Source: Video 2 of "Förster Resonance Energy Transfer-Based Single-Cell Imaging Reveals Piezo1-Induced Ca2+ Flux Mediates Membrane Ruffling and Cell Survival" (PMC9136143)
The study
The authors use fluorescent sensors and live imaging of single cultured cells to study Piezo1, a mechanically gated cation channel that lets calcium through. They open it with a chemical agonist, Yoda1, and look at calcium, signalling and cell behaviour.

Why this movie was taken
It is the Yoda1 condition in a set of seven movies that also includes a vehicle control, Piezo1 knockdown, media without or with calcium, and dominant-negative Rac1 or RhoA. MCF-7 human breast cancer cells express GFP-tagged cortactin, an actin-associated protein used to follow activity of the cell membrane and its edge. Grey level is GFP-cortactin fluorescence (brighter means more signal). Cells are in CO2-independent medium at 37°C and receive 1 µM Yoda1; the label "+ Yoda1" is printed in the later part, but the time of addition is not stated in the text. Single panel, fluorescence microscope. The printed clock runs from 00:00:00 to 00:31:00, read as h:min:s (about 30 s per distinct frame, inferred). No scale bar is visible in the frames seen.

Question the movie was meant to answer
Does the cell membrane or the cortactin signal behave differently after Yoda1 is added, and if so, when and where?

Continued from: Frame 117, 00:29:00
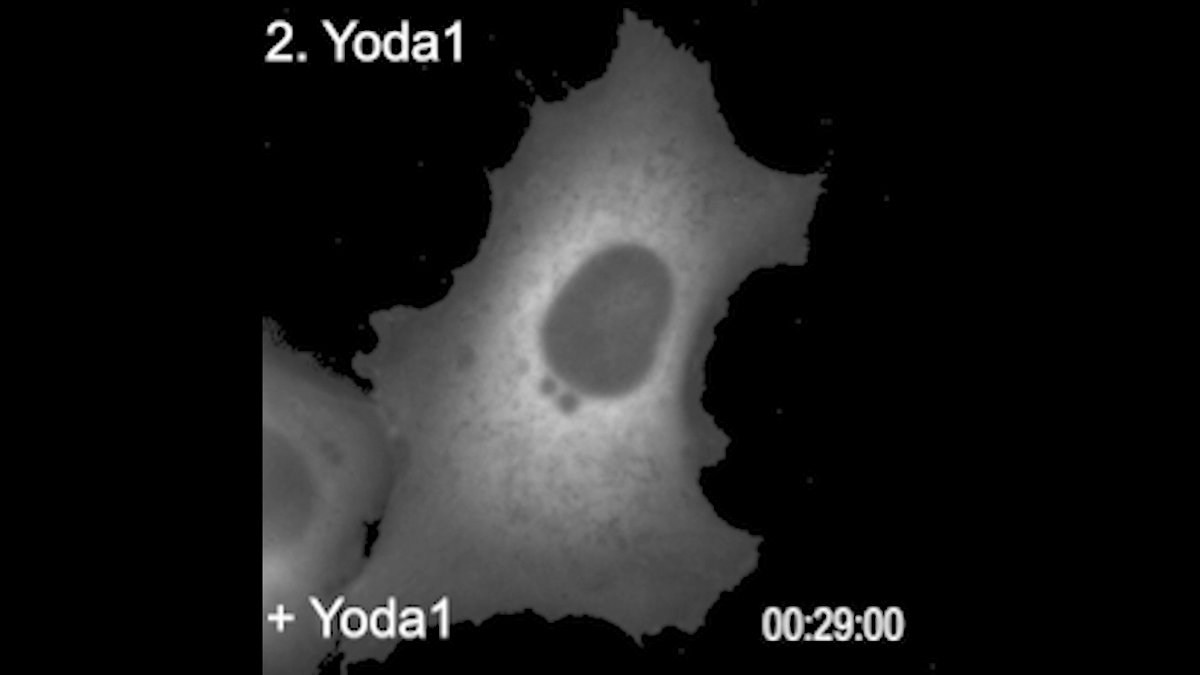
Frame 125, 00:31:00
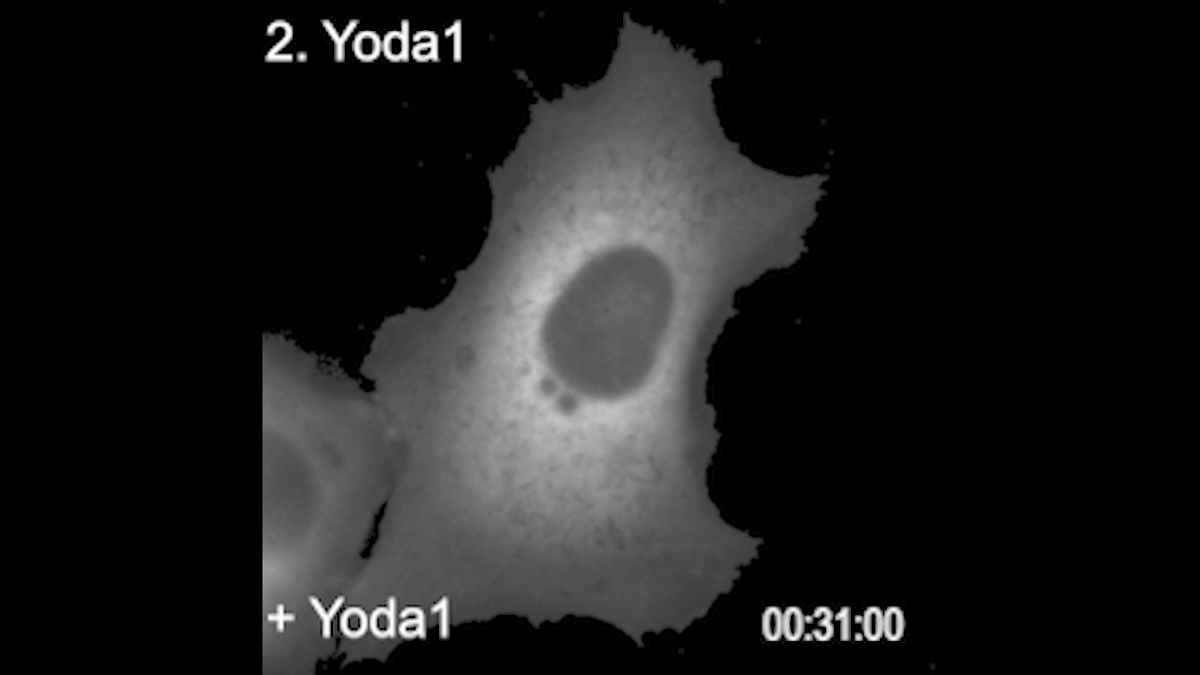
The cell ends with its edge still moving, but in small adjustments with little cortactin recruitment. On the concave side just below the nucleus, the pointed protrusion loses its tip by 00:29:30 while the notch below it fills, leaving a nearly even, serrated margin that continues the fringe beside the nucleus. No bright cortactin fold forms this time, so the sheet is probably being evened out by slight withdrawal and local spreading. The lobe above the neighbour contact fills its notch as its upper corner rounds back. The corner below the nucleus becomes spiky, with a hooked tip at 00:30:00, and its lower flank recedes, perhaps leaving adhered remnants. The gap between the cells is a thin slit. The neighbour's upper margin has a thin, patchy fringe close to the display cutoff, so its apparent advances and retreats are unreliable.

Over the movie, a quiet edge became strongly active minutes after Yoda1, with brief, shifting cortactin bursts that later weakened. The cell stays about 16% more spread than at rest and its edge about twice as mobile, so the response has faded without reversing. That fits declining Piezo1–Rac1 drive or a long lull. Attribution to Piezo1, calcium or Rac1 depends on the companion controls.

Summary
This MCF-7 cell's outline reflects a contest between actin-driven protrusion and, probably, tension between anchored corners. From 00:00:00 to 00:07:00 the edge is quiet: concave margins persist and cortactin stays mostly cytoplasmic, even though "+ Yoda1" appears at 00:05:00. At 00:08:00 fine projections fringe the corners and enter the gap to the neighbour. Broad sheets follow from 00:08:30 and ruffles from 00:09:30, with short-lived cortactin rims, folds and patches through about 00:18:00. Sheets spread, fold and withdraw while others form nearby, and the cell gains about 20% in spread area by 00:17:00. Retraction then leads until about 00:20:30, and later bursts are smaller, several of them at one site on the concave side just below the nucleus. At 00:31:00 bright rims are almost gone, but the cell is still about 16% larger than at rest and its edge about twice as mobile.

In other cells, Piezo1 opening admits calcium, and Rac1–Arp2/3 builds branched actin that binds cortactin. Yoda1 probably tips the balance toward protrusion by such a route, while contraction and adhesion limit it. The route is not universal: in EGF-stimulated A431 cells Yoda1 suppressed Rac1 activation and ruffling (PMC9012786). None of these signals is measured here.

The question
Yes, both the edge and cortactin behave differently after Yoda1. The edge is quiet at 00:00:00–00:07:00, fringed at 00:08:00, and most active from about 00:09:30 to 00:18:00, when its turnover is three to four times the resting level. At 00:17:00 cortactin marks the tips below the nucleus and the arm's margin. The response begins at corners and spreads to the flanks; the margin beside the nucleus joins late. Activity is weaker but persists at 00:25:00 and 00:31:00.

The companion movies help with cause. The control cell (its movie also prints "+ Yoda1") shows only fine spikes, and the Piezo1-knockdown and Rac1 N17 cells form no such burst of sheets, which fits a need for Piezo1 and Rac1. Without calcium there is slow spreading and a few late ruffles, but no early burst. The RhoA N19 cell still forms sheets and cortactin bands from about 00:08:00. These are one movie per condition, with cells of very different resting shape, so they support the route without proving it.

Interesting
1. Edge activity lags the label by two and a half to three minutes. Yoda1 usually raises calcium faster in other cells, so slow steps may lie downstream, or mixing may be slow. Here cell and neighbour jump together at 00:07:30, so the drug may have arrived late, or handling may have contributed. In the RhoA N19 movie a similar jolt comes at 00:05:30 and protrusion still waits until about 00:08:00, which favours a real lag. Imaging calcium, active Rac1 and cortactin together, with a tracer dye, would separate these.

2. The margin beside the nucleus is bare at 00:17:00, creeps outward by 00:25:00 and is wider still at 00:31:00, even relative to the nucleus. Just below it, the same stretch of edge carries cortactin bursts at 00:16:00, 00:18:00–00:19:00, 00:22:00 and 00:26:00. Actin cables or weak adhesion could hold back the first and a persistent signalling or adhesion site favour the second. The contrast is clear, the mechanism a guess. Laser-cutting the bare margin, or adding a myosin inhibitor, before Yoda1 should speed its response if tension restrains it.

3. Cortactin often brightens where sheets fold or retract, but at 00:16:00 it flared inside a sheet that went on widening. It may mark ruffles more than steady advance; I am moderately sure, because overlapping membrane also brightens the signal. Imaging a membrane marker, Arp2/3 and cortactin together in 3D would test this.

